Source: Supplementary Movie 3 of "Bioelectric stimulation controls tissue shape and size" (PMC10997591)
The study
The authors grow hollow three-dimensional epithelial tissues in hydrogel inside a perfused electrobioreactor, apply direct current electric fields, film the tissues live, and ask how they respond.

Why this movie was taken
It is part of the basic description of single cysts under stimulation. The sample is an MDCK-II (canine kidney) cyst, a single-layered, hollow sphere of cells grown from one cell for about 96 h in Geltrex basement membrane gel. No drug treatment is listed. Left panel: 10x transmitted light image, no fluorescent marker. Right panel: the binarized mask of the same cyst (white on black), the kind used to measure cross-sectional area. Stimulation is at medium current (1.1 mA/mm², about 7.5 V/cm): 1 h field off, 4 h field on, 3 h field off. The printed label gives the time and field state; "Field ->" marks stimulation, and the anode is on the left in the paper's figures. One frame every 10 min, 0 to 480 min. Scale bar 50 µm.

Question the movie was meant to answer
How do the cyst's size, shape and position compare before, during and after the field is applied, and if anything changes, when?

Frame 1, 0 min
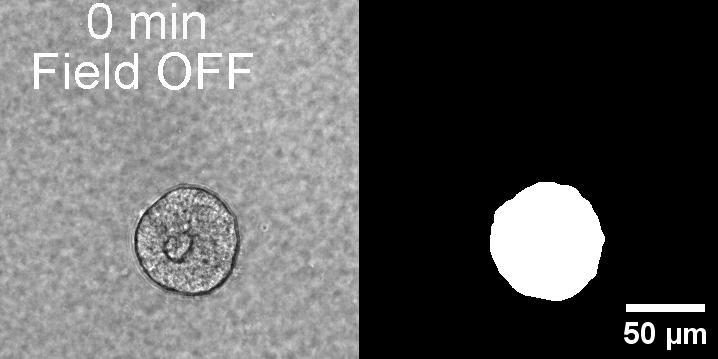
The cyst is resting before stimulation: a compact, nearly round epithelial shell about 70 µm across, closed and smooth-edged in the gel. Its wall is a single layer of MDCK-II cells whose basal sides grip the laminin-rich matrix through integrins and whose apical sides face a sealed lumen. In MDCK cysts generally, tight junctions seal the layer, Na⁺/K⁺-ATPase powers ion transport, and apical chloride secretion through channels such as CFTR draws water inward (PMC3594167). The resulting lumen pressure is balanced by tension in the actomyosin cortex and by the elastic gel, so size reads out the balance between fluid pumping, leakage and wall mechanics.

In this unlabelled image, a refractile line marks the basal boundary, while overlapping cells make the interior granular. No open cavity is evident, so the lumen may be closed to a narrow slit or hidden by the cells above it. A sharply outlined round form about 15–20 µm across, off centre, could be a cell or debris lodged at the apical side, or a small lumen; its outline alone cannot decide. The mask records the outer outline only, so it cannot separate lumen volume from cell volume.

The field will impose a direction on this roughly symmetric tissue. It could drive ion and water transport and so swell the cyst, steer cell migration toward one electrode, or deform the wall; the hour without field supplies the baseline for telling these apart.

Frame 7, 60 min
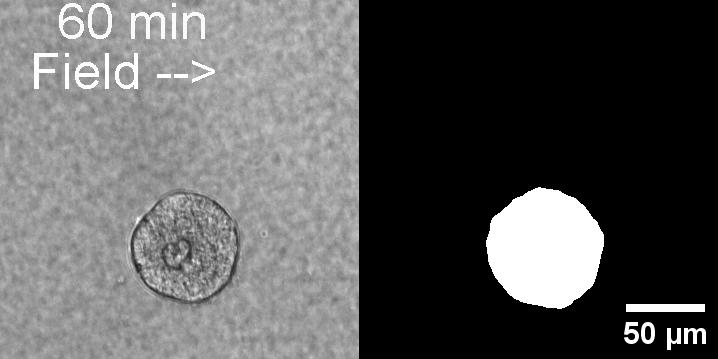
The cyst holds close to steady state through its unstimulated hour, as expected if ion and fluid secretion, leak, wall tension and gel resistance nearly balance. Its outline stays closed and nearly round, and its diameter rises only from about 73 to 74 µm. That is roughly 3% in mask area, within the scatter between masks, but about 5% when the wall itself is followed, rising by just under 1% every 10 min. Slow filling or growth is therefore likely. The brief points on the mask edge are probably segmentation errors, because the wall itself stays smooth there.

The cyst is not migrating: its shift of about 4 µm matches that of the surrounding gel, so the sample as a whole drifted. Inside, the small rounded form becomes more two-lobed and stays so from 40 min, perhaps as two attached cells or fragments turn or as a small lumen remodels, though focus also varies.

The field is only now switching on, so this frame is effectively the baseline. Sustained swelling, asymmetry, or movement relative to the gel would stand out against it.

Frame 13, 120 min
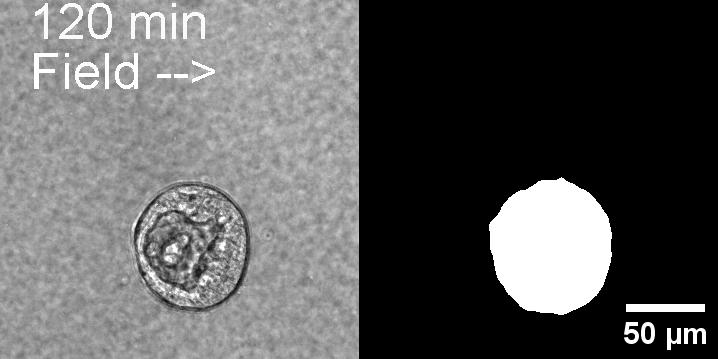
The cyst is now inflating, probably because ions and water are entering the lumen faster than they leak out. Its cross-section grows by about a fifth in the first hour of field. Growth is already visible at 70 min and runs at about 4% per 10 min, against less than 1% beforehand, so the change of pace falls within about 10 min of field onset. That is too fast for proliferation to be the likely main cause, and favours a quick change in ion entry through channels and transporters, with water following osmotically, though cell swelling could contribute.

The lumen opens beside and around the small rounded form. Branched clefts appear next to it at 70–80 min and join into an irregular, lobed cavity about 50 µm across, while the form keeps its own outline and from 110 min sits inside the cavity as a bright clump. It is therefore probably debris or shed cells within the lumen rather than the lumen itself. A focus change between 100 and 110 min makes the cavity edge look suddenly sharper than the filling alone would.

Inflation is uneven. The cyst is now about 87 µm across the field but 78 µm along it. The lumen lies toward the anode, leaving an apparently thicker wall on the cathode side. Relative to the gel, the cathode-facing edge moves about 5 µm outward while the anode-facing edge does not advance, so this is asymmetric expansion rather than clear migration.

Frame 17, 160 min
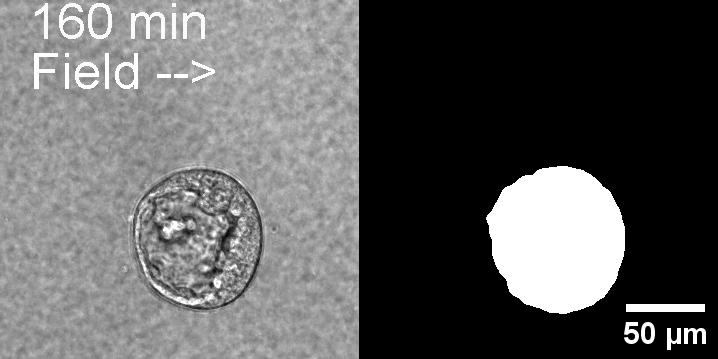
The lumen is still filling, with no sign yet that back-pressure, leak or gel resistance has caught up with inflow. The cyst's cross-section gains roughly another fifth in 40 min of field, faster than in the first hour and without a plateau, and is now nearly half above baseline.

The irregular cavity widens from about 50 µm to roughly 50 by 65 µm. Its roughly traced area gain accounts for most of the cyst's growth, which favours fluid entry over cell swelling. The anode-side wall looks thin and stretched while the cathode-side wall stays about 20 µm thick; cells there may be piled up, taller or seen obliquely. The bright clump keeps its place in the cavity until about 150 min and then shifts sideways to the field, as debris or a group of shed cells would.

The cathode-facing edge advances about 8 µm and the anode-facing edge about 3 µm. The speck beside the cathode side moves about half as far as that edge, while gel farther away drifts less than 1 µm along the field. The swelling cyst is therefore pushing nearby gel aside, and its expansion really is biased toward the cathode. Whole-cyst migration remains unproven.

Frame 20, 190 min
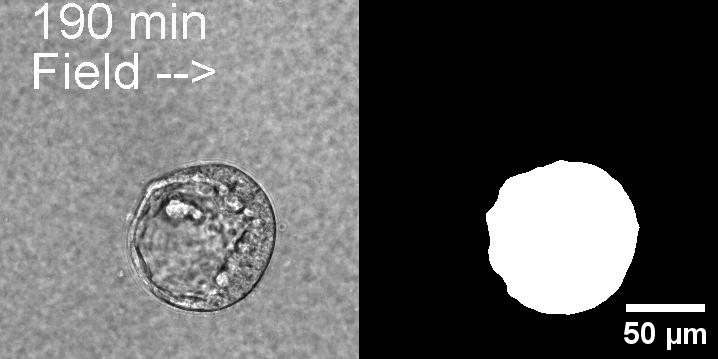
The lumen is still inflating without a plateau. The cyst's cross-section gains roughly another 15–20% in 30 min, at a steady pace, reaching about 70% above baseline. Inflow therefore still exceeds leak, and the seal holds well enough to sustain filling.

The cyst now grows about 10 µm along the field but only 4–5 µm across it, so its earlier elongation across the field mostly disappears. The cavity also becomes smoother and less lobed, widening to about 65 µm along the field, as expected if pressure is unfolding the apical surface. The anode-side wall remains thin while the cathode-side wall stays about 20 µm thick, so the cells are not sharing the stretch evenly. The bright clump shifts within the cavity outline, fitting loose debris, though overlying cells remain possible.

The cathode-facing edge advances about 8–9 µm and the anode-facing edge no more than 2–3 µm, with nearby gel specks pushed outward on both sides. Since the field came on, the cathode-facing edge has moved about 22 µm and the anode-facing edge only 1–3 µm, while distant gel drifted about 1 µm. The cyst's centre has thus shifted about 10 µm toward the cathode. One-sided inflation could do this without the cyst migrating.

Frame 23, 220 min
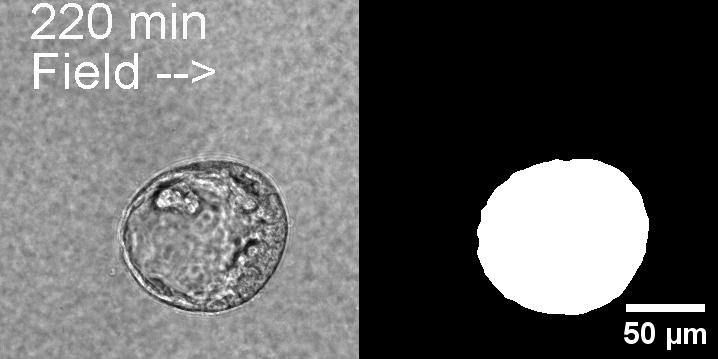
The cyst keeps inflating and is now elongating along the field. Its cross-section gains roughly 15% and approaches twice the baseline, but it widens by about 12 µm along the field and only about 2 µm across it, reaching roughly 108 by 99 µm. Uniform pressure in a uniform shell and gel would round the cyst, so the walls facing the electrodes are probably yielding more, or the field is stressing them directly. Uneven gel resistance could do the same.

The cathode-side wall remains thick but looks more cobbled, as though individual cells are rounding or bulging into the lumen, while the anode-side wall stays thin. These cells could be a reserve not yet stretched, or could be accumulating there; focus prevents a choice.

Both electrode-facing edges advance about 5–7 µm, and the anode-side speck moves outward with its edge, so in this interval the anode side finally yields as much as the cathode side. Over the whole field period the bias remains strong: about 28 µm at the cathode-facing edge against about 7 µm at the other, far more than the drift of the gel. Growth is smallest in the last 10 min, but one interval cannot establish a plateau.

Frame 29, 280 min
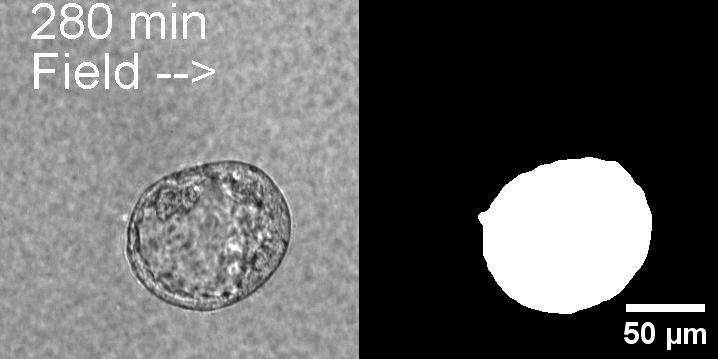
The cyst has stopped inflating although the field is still on, so loss of lumen fluid now roughly balances entry, and briefly exceeds it. The cross-section gains only about 4–5% by 240–250 min, loses about 6% by 270 min and then steadies near its 220 min size, nearly twice baseline. This confirms the slowdown suspected at 220 min.

Rising pressure and wall tension could oppose inflow, or stretched junctions could leak more; pumping could also be weakening. The wall shows no visible rupture or collapse, which favours a gradual rebalancing.

From about 260 min, the anode-side and lower walls look thicker, with separate inner and outer contours, as if less stretched, and the cavity margin blurs. The wall may be relaxing or contracting, but a focus change could look similar.

The anode-facing edge withdraws about 4 µm from its farthest point, while the cathode-facing edge ends about 2 µm farther out. Distant gel hardly drifts along the field meanwhile, so the cyst is reshaping, with its anode side recoiling first; this does not establish migration. The mask's late bump is a speck outside the wall, not a cellular protrusion.

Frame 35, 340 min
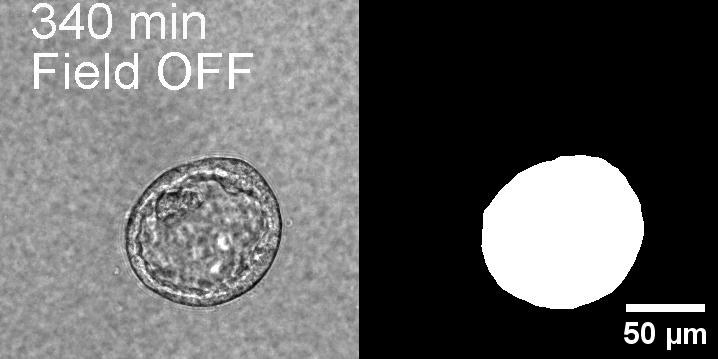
The cyst keeps most of its fluid after the field is switched off at 300 min but begins to shrink slowly. The outline is almost unchanged to 300 min, then loses about 6% of its cross-section by 340 min, remaining just over four-fifths above baseline. The inflated state therefore does not need a continuous field. The seal still holds, and fluid probably leaks or is reabsorbed slightly faster than it enters, pushed by wall tension and the compressed gel.

Shrinkage is directional: the cathode-facing edge retreats about 5 µm, while the anode-facing edge and the height barely change. The elongation along the field is thus relaxing.

The wall also evens out. The cobbled, 20 µm thick cathode side resolves from 310–320 min into a continuous layer roughly 10 µm thick, similar to the rest. Cells may have spread back around the lumen or relaxed in shape, though sharper focus could contribute. The clump stays in place, making attachment to the wall more likely than loose debris.

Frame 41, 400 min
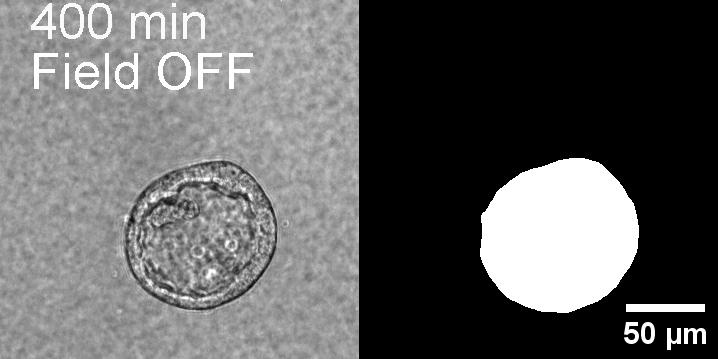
The cyst continues its slow deflation, and the wall is recoiling as the lumen loses fluid. Its cross-section falls only about 2% over the hour, to roughly 100 by 98 µm and still nearly 80% above baseline, so the seal is largely intact and leak or reabsorption exceeds secretion only slightly.

The cavity shrinks more than the outer outline, from about 78 to 71 µm along the field. The upper and cathode-side walls thicken to roughly 13–16 µm, and the inner margin becomes scalloped. Cells released from stretch probably grow taller as their apical surfaces contract, though cell swelling or a focus change could exaggerate this. A flattened shoulder above the anode side suggests the wall is slackening unevenly.

The cathode-facing edge retreats about 3 µm, and the speck beside it follows by about 2 µm, fitting elastic gel recoil plus slight drift. The clump stays near the wall but flattens; small round bodies appearing over the lumen from 370 min may be debris, blebs or cells coming into focus.

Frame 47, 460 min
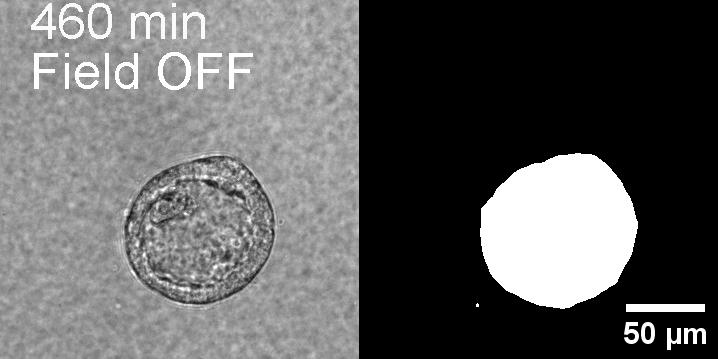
The cyst has almost stopped deflating and remains enlarged, with fluid loss now nearly matched by entry. Its outer size stays at about 100 by 99 µm, roughly 75% above baseline in cross-section, 160 min after the field ended. The retained volume argues against a large persistent leak. Geltrex may also have yielded around the swollen cyst and no longer push it back fully.

The wall continues to thicken modestly, most clearly along the lower side, from about 9 to 12 µm, while the cavity narrows slightly inside a nearly unchanged outline. Cells may be growing taller as their apical surfaces contract, or swelling. The granular, less distinct lumen suggests some contribution from focus, so the lumen loss is uncertain.

The anode-side shoulder flattens further, leaving a blunt corner toward the cathode, consistent with uneven wall tension or cell crowding. The whole cyst shifts about 3 µm sideways to the field, but the surrounding gel moves similarly, so this is mainly drift rather than migration.

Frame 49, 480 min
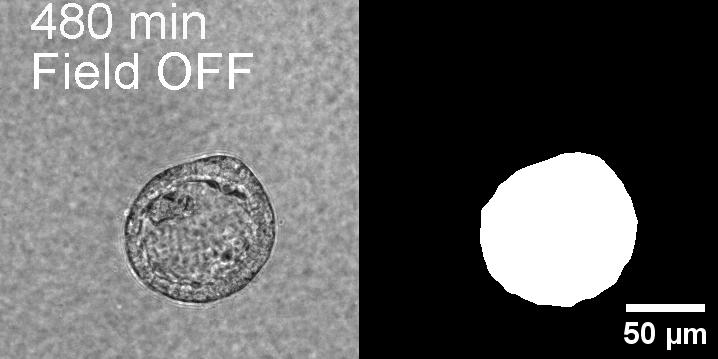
The cyst ends the recording close to a new steady state, still enlarged three hours after the field went off. Its outline stays at about 99–100 by 98 µm, some 75% above baseline in cross-section, so fluid entry and loss nearly balance and the epithelial seal persists.

The anode-side shoulder remains flat beside a blunt corner toward the cathode, where the wall is about 16–17 µm thick. High, uniform lumen pressure should round the shell, so pressure is probably modest, with crowded cells or uneven gel holding the corner. Dark patches along the apical margin there sharpen, perhaps as folds or debris, while the lower margin blurs, so focus probably contributes.

Over the whole movie, growth changed pace within about 10 min of field onset, inflation stopped before switch-off, and only part of it reversed. Elongation along the field largely relaxed. The cathode-facing edge ends about 20 µm outside its baseline position and the anode-facing edge about 5 µm, so the cyst's centre remains roughly 7–8 µm toward the cathode, beyond gel drift; lasting one-sided expansion can explain this without migration. Timing implicates the field, but this single cyst cannot identify the transport route or exclude some spontaneous growth.

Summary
An MDCK cyst is a sealed epithelial shell whose size reflects ion-driven water entry, leak, wall tension and gel resistance. During the unstimulated hour (0–60 min) this cyst stayed round, about 73–74 µm across, with no clearly open lumen and a small round body inside that was probably debris or shed cells. Growth quickened from under 1% to about 4% per 10 min within about 10 min of field onset, and a cavity opened around that body. Cross-section was nearly half above baseline at 160 min, about doubled by 220 min and peaked at 240–250 min. Growth of the cavity accounted for much of the early expansion, so fluid probably entered the lumen. The anode-side wall thinned while the cathode-side wall stayed thick, and the cyst lengthened along the field.

Inflation stopped, and the cyst shrank slightly, before switch-off at 300 min. The cyst then lost fluid slowly, the wall became more even and later thickened, and the outline settled by 460–480 min at about 75% above baseline. The seal evidently held. The unlabelled images do not show which channels, transporters or junctional pathways carried the fluid.

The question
Size is answered clearly for this cyst: it was nearly stable before the field, inflated from the first 10 min of field, plateaued by about 250 min, and only partly deflated after 300 min (compare 0, 70, 160, 220, 400 and 480 min).

Shape is answered partly. The cyst went from near-round to slightly taller across the field (120–160 min), then elongated along it (about 108 by 99 µm at 220 min), and lost most of that elongation after switch-off, although a flattened shoulder and blunt corner remained.

Position changed with size. Corrected for about 1 µm of gel drift along the field, the cathode-facing edge moved out about 32 µm by 250 min and the anode-facing edge about 6 µm, so the centre shifted about 13 µm toward the cathode and ended roughly 7–8 µm from its start. The cyst also expanded unevenly across the field. One-sided inflation could explain all of this, so migration of the whole cyst is not established. One cyst without an unstimulated control cannot prove causation.

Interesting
1. The wall was thin toward the anode and thick toward the cathode during the field, then evened out from 310–320 min. In the same study's E-cadherin movie (Supplementary Movie 7), the thick side forms toward the cathode and switches sides when the field is reversed, so the field probably sets this polarity there. Human renal epithelial cells also migrate toward the cathode (PMC8476913), so cells may crowd that way around the wall. Confident in the asymmetry, moderately in the cause here, because individual cells cannot be followed. Track nuclei in 3D and block migration.

2. Growth quickened within about 10 min of field onset, accelerated after 120 min and stopped before switch-off. The quick start suggests a direct effect on ion transport; the acceleration could reflect lumen opening or wall softening, and the plateau back-pressure, junctional leak or weakening transport. Confident in the timing, unsure of the mechanism. Inhibit CFTR or Na⁺/K⁺-ATPase, track a dextran for leak, measure lumen pressure, and vary gel stiffness.

3. Late in recovery the wall thickened and the cavity narrowed while the outline barely changed. Fluid may have left the lumen as cells swelled or grew taller, and yielded gel may have helped hold the outer size. Low to moderate confidence. Measure cell and lumen volumes separately in 3D, track beads in the gel, and inhibit myosin during recovery.

